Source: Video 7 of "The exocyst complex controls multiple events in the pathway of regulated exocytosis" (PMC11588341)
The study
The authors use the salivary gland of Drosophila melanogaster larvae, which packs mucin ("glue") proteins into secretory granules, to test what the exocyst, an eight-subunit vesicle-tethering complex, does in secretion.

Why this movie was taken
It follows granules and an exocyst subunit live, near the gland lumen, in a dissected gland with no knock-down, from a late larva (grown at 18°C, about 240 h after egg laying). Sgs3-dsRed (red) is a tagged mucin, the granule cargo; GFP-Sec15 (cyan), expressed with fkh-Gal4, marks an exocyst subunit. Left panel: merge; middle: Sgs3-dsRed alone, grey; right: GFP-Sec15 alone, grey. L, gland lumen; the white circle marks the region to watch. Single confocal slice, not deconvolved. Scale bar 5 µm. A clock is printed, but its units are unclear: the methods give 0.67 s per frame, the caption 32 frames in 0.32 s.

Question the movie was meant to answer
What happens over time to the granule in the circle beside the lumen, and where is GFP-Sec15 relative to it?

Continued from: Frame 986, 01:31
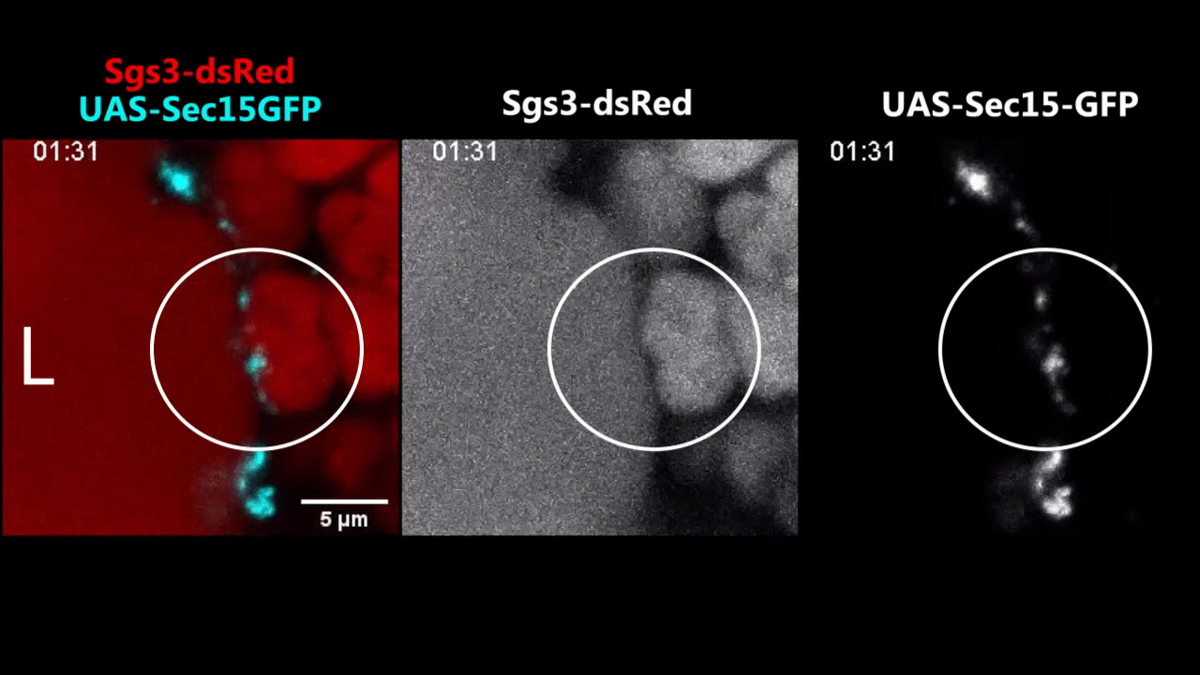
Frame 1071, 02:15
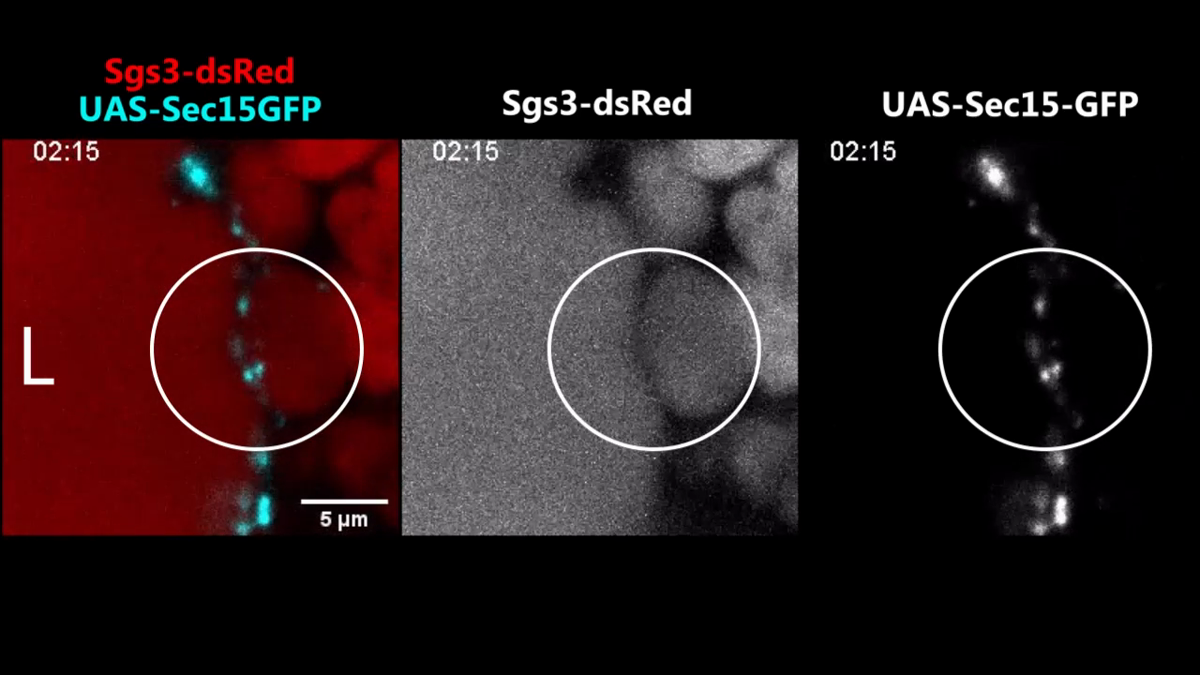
This is the replay of the fusion event, and it shows the granule switching state abruptly. It stays bright and two-lobed until 02:07; by 02:15 it is dim, has lost its waist and bulges toward the lumen. Its mucin had already dimmed by about a fifth while docked, but sealed neighbours dimmed as much, so that was probably bleaching. The further drop of about 30% within 6 to 8 clock units is not shared, which fits sudden pore opening better than slow leakage. Both lobes fall together, as expected of one continuous compartment. The mucin ends about 15% dimmer than the adjacent lumen's. The cross-section enlarges by only about 12%, which seems too small for hydration alone to cause such a drop, so some cargo has probably left already, although swelling outside this slice or altered dsRed fluorescence could contribute.

GFP-Sec15 shows no burst of recruitment before fusion. The waist cluster is already becoming two-lobed by about 01:53, then resolves into two spots at fusion, so this rearrangement starts in the docked state. The upper punctum shifts only about 0.5 µm, while the bulging granule edge now reaches a faint Sec15 patch on its lumen side. Existing tethers probably persist through pore opening.

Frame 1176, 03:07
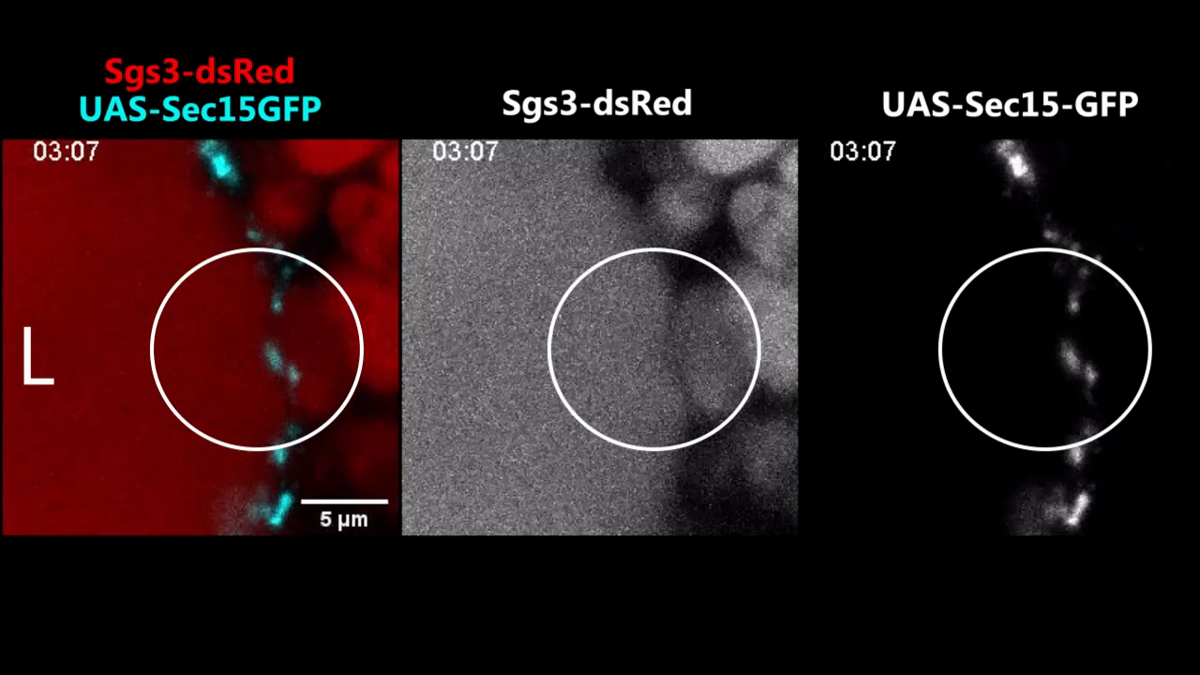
This is the replay of the emptying phase, and the fused granule again narrows steadily without collapsing abruptly. Its lumen-facing edge retreats about 2 µm, while its cell-facing edge barely moves against the bright granules behind. Those granules shift less than 0.3 µm, so the tissue as a whole is not moving. GFP-Sec15 clusters beyond the granule retreat about 1 µm the same way, so the apical surface itself is probably drawing back, and only the remaining part of the narrowing points to this granule losing volume. Mucin stays about a quarter below the lumen's level as the compartment narrows, so cargo is not becoming concentrated again. It is probably leaving through a small pore outside this slice, although part of the granule may simply be leaving the slice.

GFP-Sec15 remodels at the contact after fusion. The paired waist spots dim and break up by about 02:39, then the lumen-side patch joins them, mostly between 02:49 and 02:59. The upper punctum stays compact. Shrinkage probably brings Sec15-bearing membrane together, though tilting through the slice could do the same. No Sec15 coat forms around the granule.

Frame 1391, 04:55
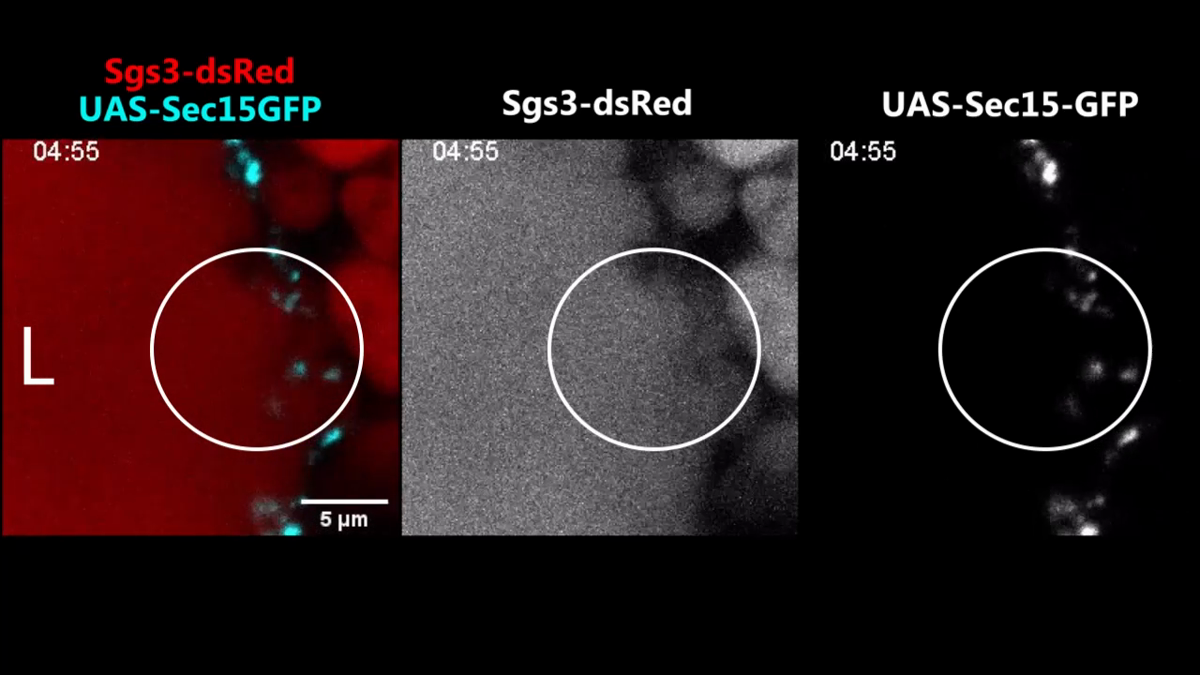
This is the replay of the opening phase, and it shows the fused granule losing mucin abruptly at its lower end before it joins the lumen. That end stays bright until about 04:29, then drops by about 40% by 04:35, as a second body of mucin opening would do. The apical boundary, indistinct around 04:19, becomes visible along the compartment just afterward, so bright mucin above or below the slice had probably been hiding it. The boundary is then lost between about 04:51 and 04:55, when mucin runs unbroken from the lumen into the granule; this could be pore widening or the pore mouth entering focus. Before that, the granule narrows by only about 1 µm, so emptying is slow.

GFP-Sec15 rearranges with this opening. The waist cluster blurs at 03:25 and compacts into one spot by 03:59. The deeper spot is already present, faintly, from about 03:43, and brightens only by 04:55, as the waist spot dims and the upper chain loosens. Sec15-bearing membrane probably folds inward or tilts into the slice as the rim changes shape. A punctum at the granule's far corner is visible from 03:25 to 03:59, then fades, but no coat forms.

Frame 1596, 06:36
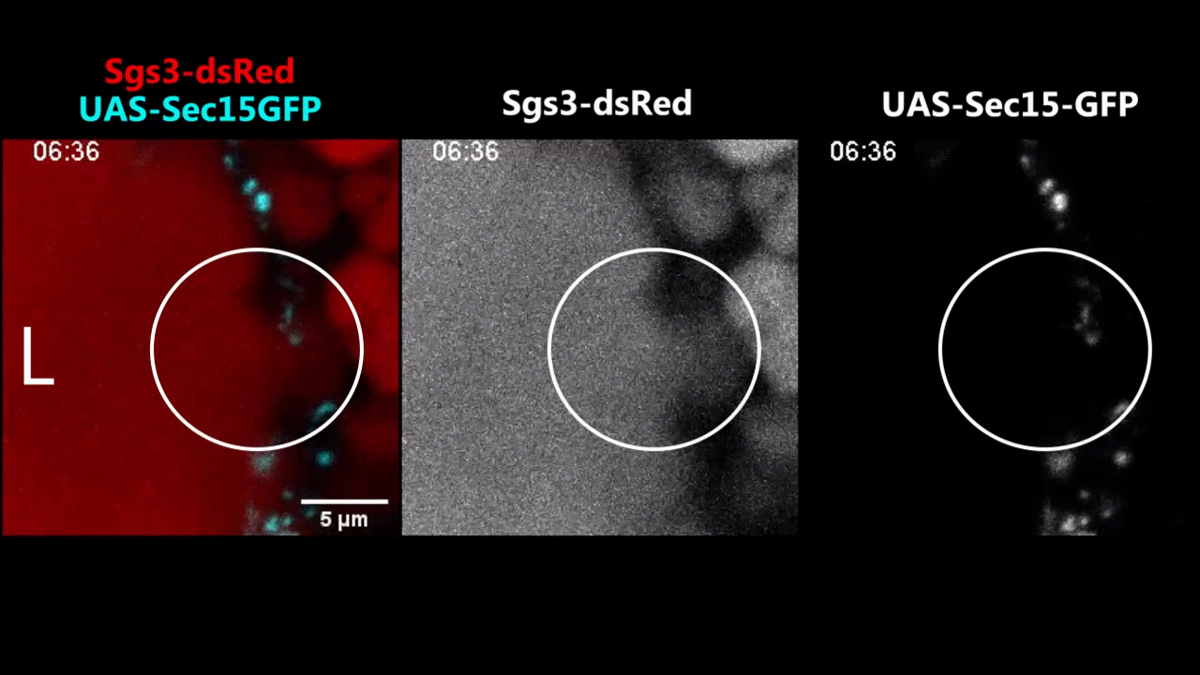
The fused granule's recess takes its final shape in this replay of the last phase, gradually and without an abrupt collapse. Apical cytoplasm thickens at its upper shoulder by about 05:27. The small wedge of cytoplasm beside the deeper Sec15 spot broadens into the lower shoulder, mostly by about 05:48 deep in the recess and clearly at the mouth by 06:02. Mucin along the middle of the recess dims with depth but keeps the same level over time, so the frames do not show cargo still leaving; membrane retrieval remains possible. Cytoplasm also thickens around the lumen-facing side of the small granule above, which stays closed and about the same size, so tissue moving through the slice probably explains part of the narrowing.

The GFP-Sec15 waist spot is gone by 05:11, and the streak grows mainly from the separate faint patch on its lumen side. It compacts by 05:45 and moves about 3 µm to the lower shoulder. The upper chain follows the large cluster above, about 1.5 µm, whereas a cluster on the lower flank moves about 2.5 µm. The rim's two sides therefore shift by different amounts. Sec15 stays in patches at the rim, probably carried by remodelling apical membrane, without a visible coat.

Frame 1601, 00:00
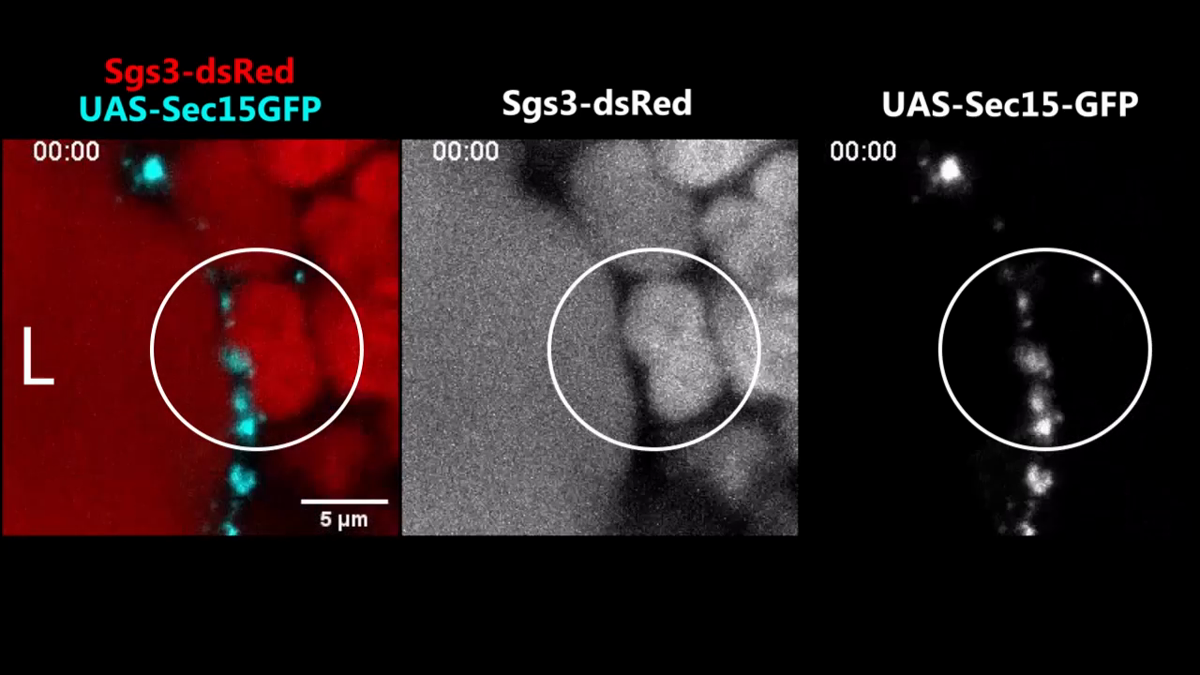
The clock has reset, so the movie is starting a second replay; the sealed granule's return is not recovery, and this frame adds no new event. Across the loop, the granule goes from docked, with concentrated mucin behind apical cytoplasm, to a lumen-like recess. GFP-Sec15 sits at the lumen-facing contact before fusion and ends as fewer, dimmer patches beside the opening, which fits tethering without proving it is required.

The dim granule above offers a useful comparison. At the start its mucin already matches the lumen's and no clear boundary closes its mouth, while a large GFP-Sec15 cluster sits on its upper shoulder, a faint punctum lies near the mouth and weak spots mark its lower shoulder. This resembles the circled granule's late state, so it has probably already fused, with Sec15 left at the rim. The far-corner punctum lies where the two compartments meet, so it may belong to this neighbour's membrane instead of the circled granule's.

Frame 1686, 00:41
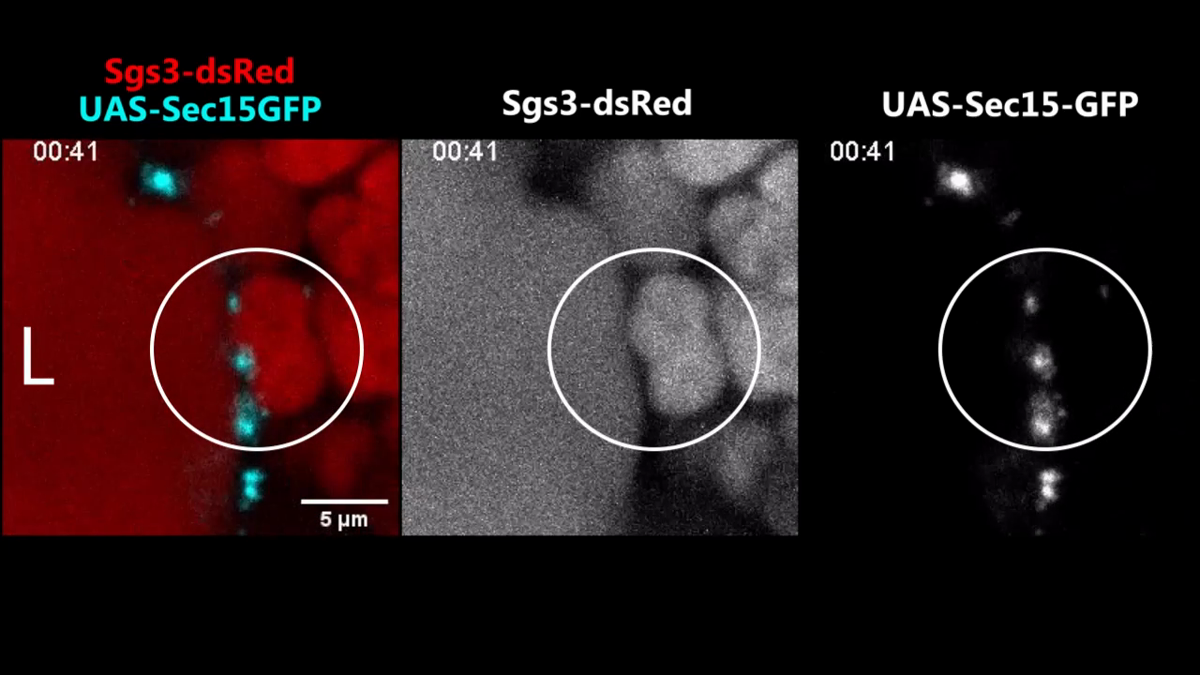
This second replay shows the same docked, unfused granule, so it adds no independent evidence. The granule stays sealed behind apical cytoplasm, and its mucin stays brighter than the lumen's.

Sec15 at the contact is again reorganising, not accumulating. The waist cluster loses its diffuse fringe and compacts, while the two clusters beside the lower lobe blend into one patch by about 00:27. A small satellite spot lies on that patch's granule-facing edge, and it may be the part that stays with the granule when the patch splits later. The upper punctum moves less than 1 µm, about as far as the tissue.

The far-corner punctum shifts toward the circled granule's edge as it dims between 00:27 and 00:35, which weakens my suggestion that it belongs to the neighbour, though a tilting membrane could look the same. At the mouth of the lumen-like granule above, the faint Sec15 spot becomes a short streak but persists, consistent with Sec15 remaining at the rim of an already fused compartment.

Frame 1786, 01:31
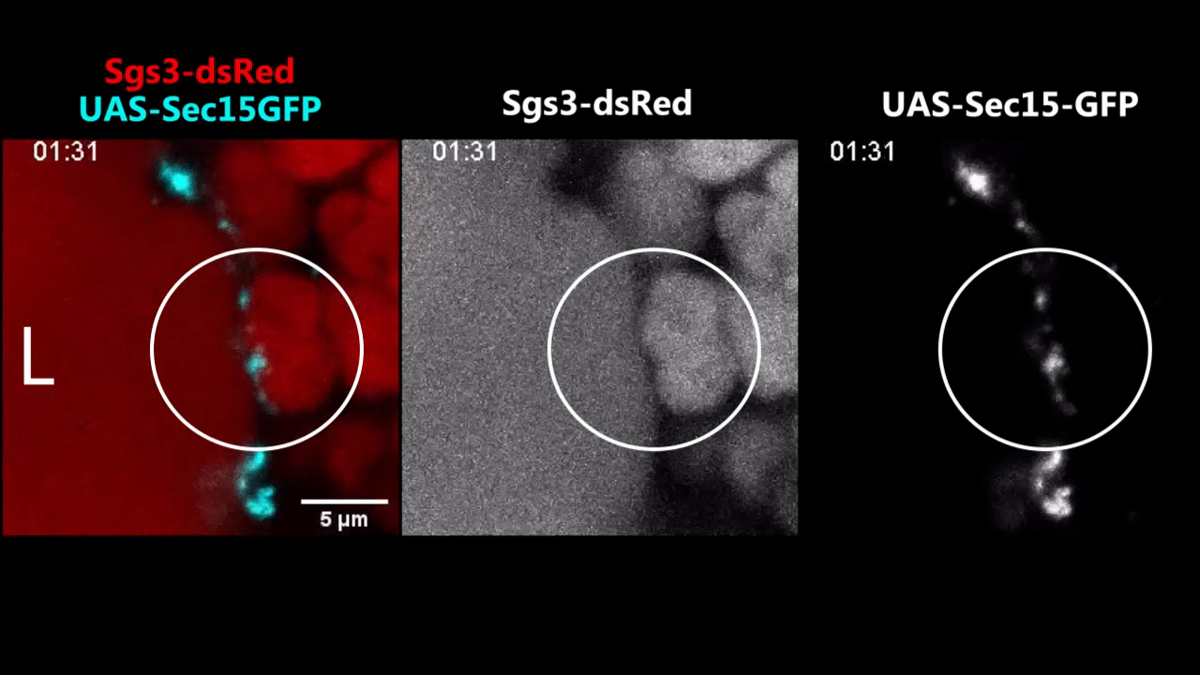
This second replay shows the same docked phase, so it adds no independent evidence. The granule stays sealed and two-lobed with concentrated mucin, while Sec15 sorts into a granule-bound pool and a pool that moves with apical membrane.

The satellite spot beside the lower-lobe patch does become the Sec15 left on the granule, as I suggested. It separates by about 00:59, when the main patch elongates toward the cluster below, and compacts by 01:23. By 01:31 it stretches into the tail reaching the waist cluster. Some Sec15 was therefore probably already held at its own contact site before the split, although tilting membrane could look similar.

The faint Sec15 patch on the lumen side of the waist, which the granule meets when it bulges at fusion, is visible throughout, so it is not recruited by fusion. The far-corner punctum shifts about 1.5 µm toward the neighbour, beyond the roughly 0.6 µm tissue drift, so which compartment owns it remains unresolved.

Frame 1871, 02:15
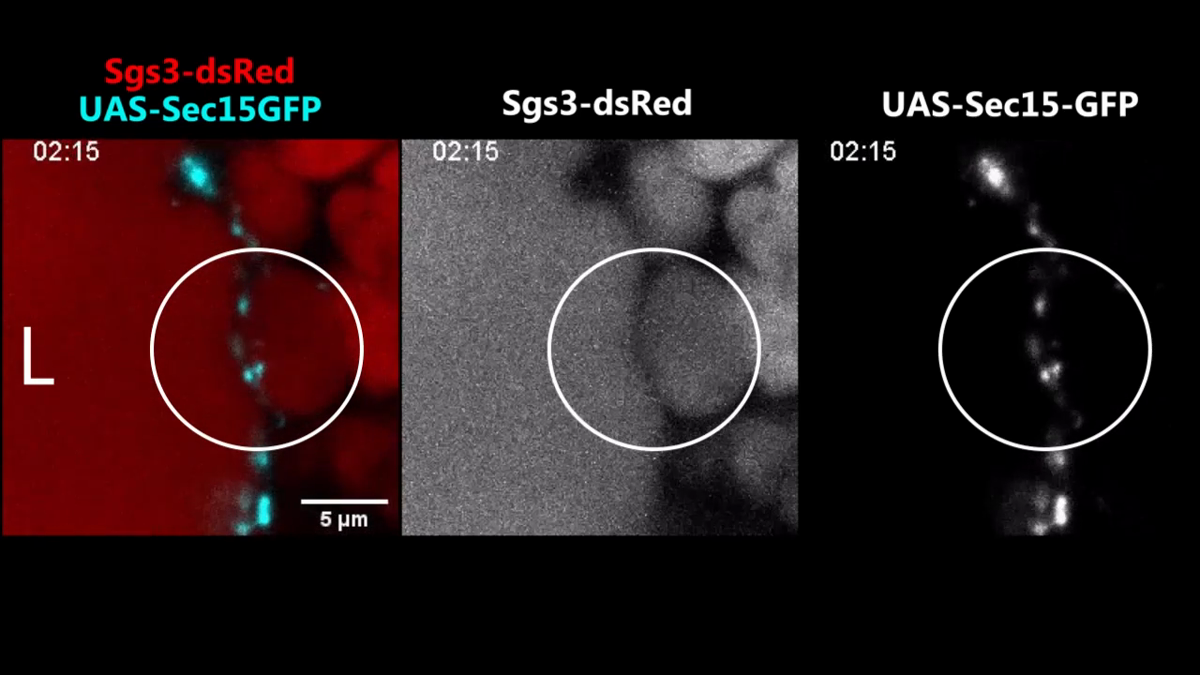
This second replay shows the same fusion event, so it adds no independent evidence. The granule stays bright and two-lobed through 02:07, then by 02:15 it has dimmed, rounded up and bulged toward the lumen, consistent with a pore opening abruptly.

GFP-Sec15 appears physically tied to the membrane that deforms. At fusion, the waist pair and, more weakly, the upper punctum shift about 0.4 to 0.7 µm toward the lumen with the bulge, while the large cluster above drifts slightly the other way, so tissue movement cannot explain it. The faint lumen-side patch, which I described as simply met by the bulge, also sharpens into an elongated spot along its edge. Pressure in the opened granule probably pushes Sec15-bearing membrane ahead of it.

Between 01:59 and 02:07, just before fusion, the far-corner punctum fades from its old place and a spot appears about 1 µm away, on the circled granule's edge. This may be the same punctum moving, or another entering the slice; its role is unclear.

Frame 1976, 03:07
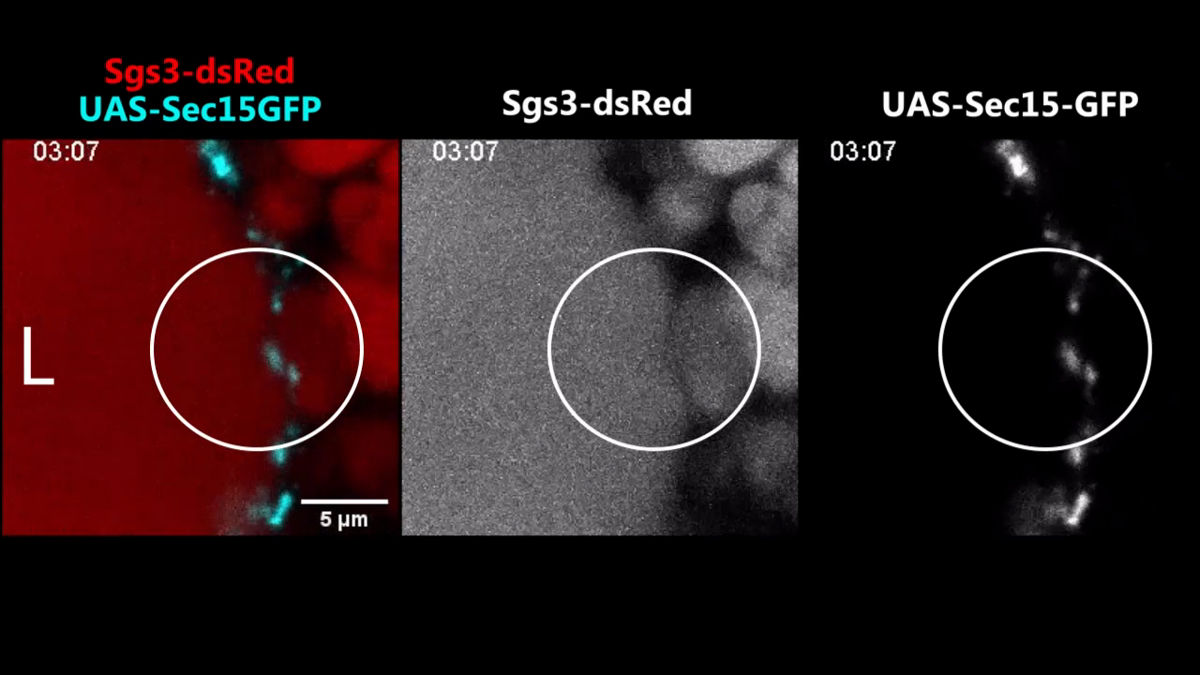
This second replay shows the same emptying phase, so it adds no independent evidence, but the contact's recoil and the slower retreat of the apical surface can now be separated in time. Between 02:15 and 02:31 the upper Sec15 punctum and the granule's lumen-facing edge both retreat about 0.6 to 0.8 µm, while GFP-Sec15 clusters beyond the granule move less than about 0.3 µm. This undoes the lumenward push seen at fusion, probably as pressure dissipates and some cargo leaves. Afterward the punctum and the large cluster above retreat similarly, about 1.3 µm each, and the cluster below about 0.8 µm, yet the bright granules behind hardly move. The apical surface therefore probably draws back as a sheet, and later narrowing is weaker evidence that this granule alone is emptying. The mucin shows no further sudden drop.

Sec15 regroups rather than disperses. The waist pair dims, its lumen-side part joins the neighbouring patch by about 02:59, and its deeper part stays as a small spot. The upper punctum gains a faint chain toward the granule's upper shoulder, perhaps as membrane folds or tilts into the slice. No coat forms.

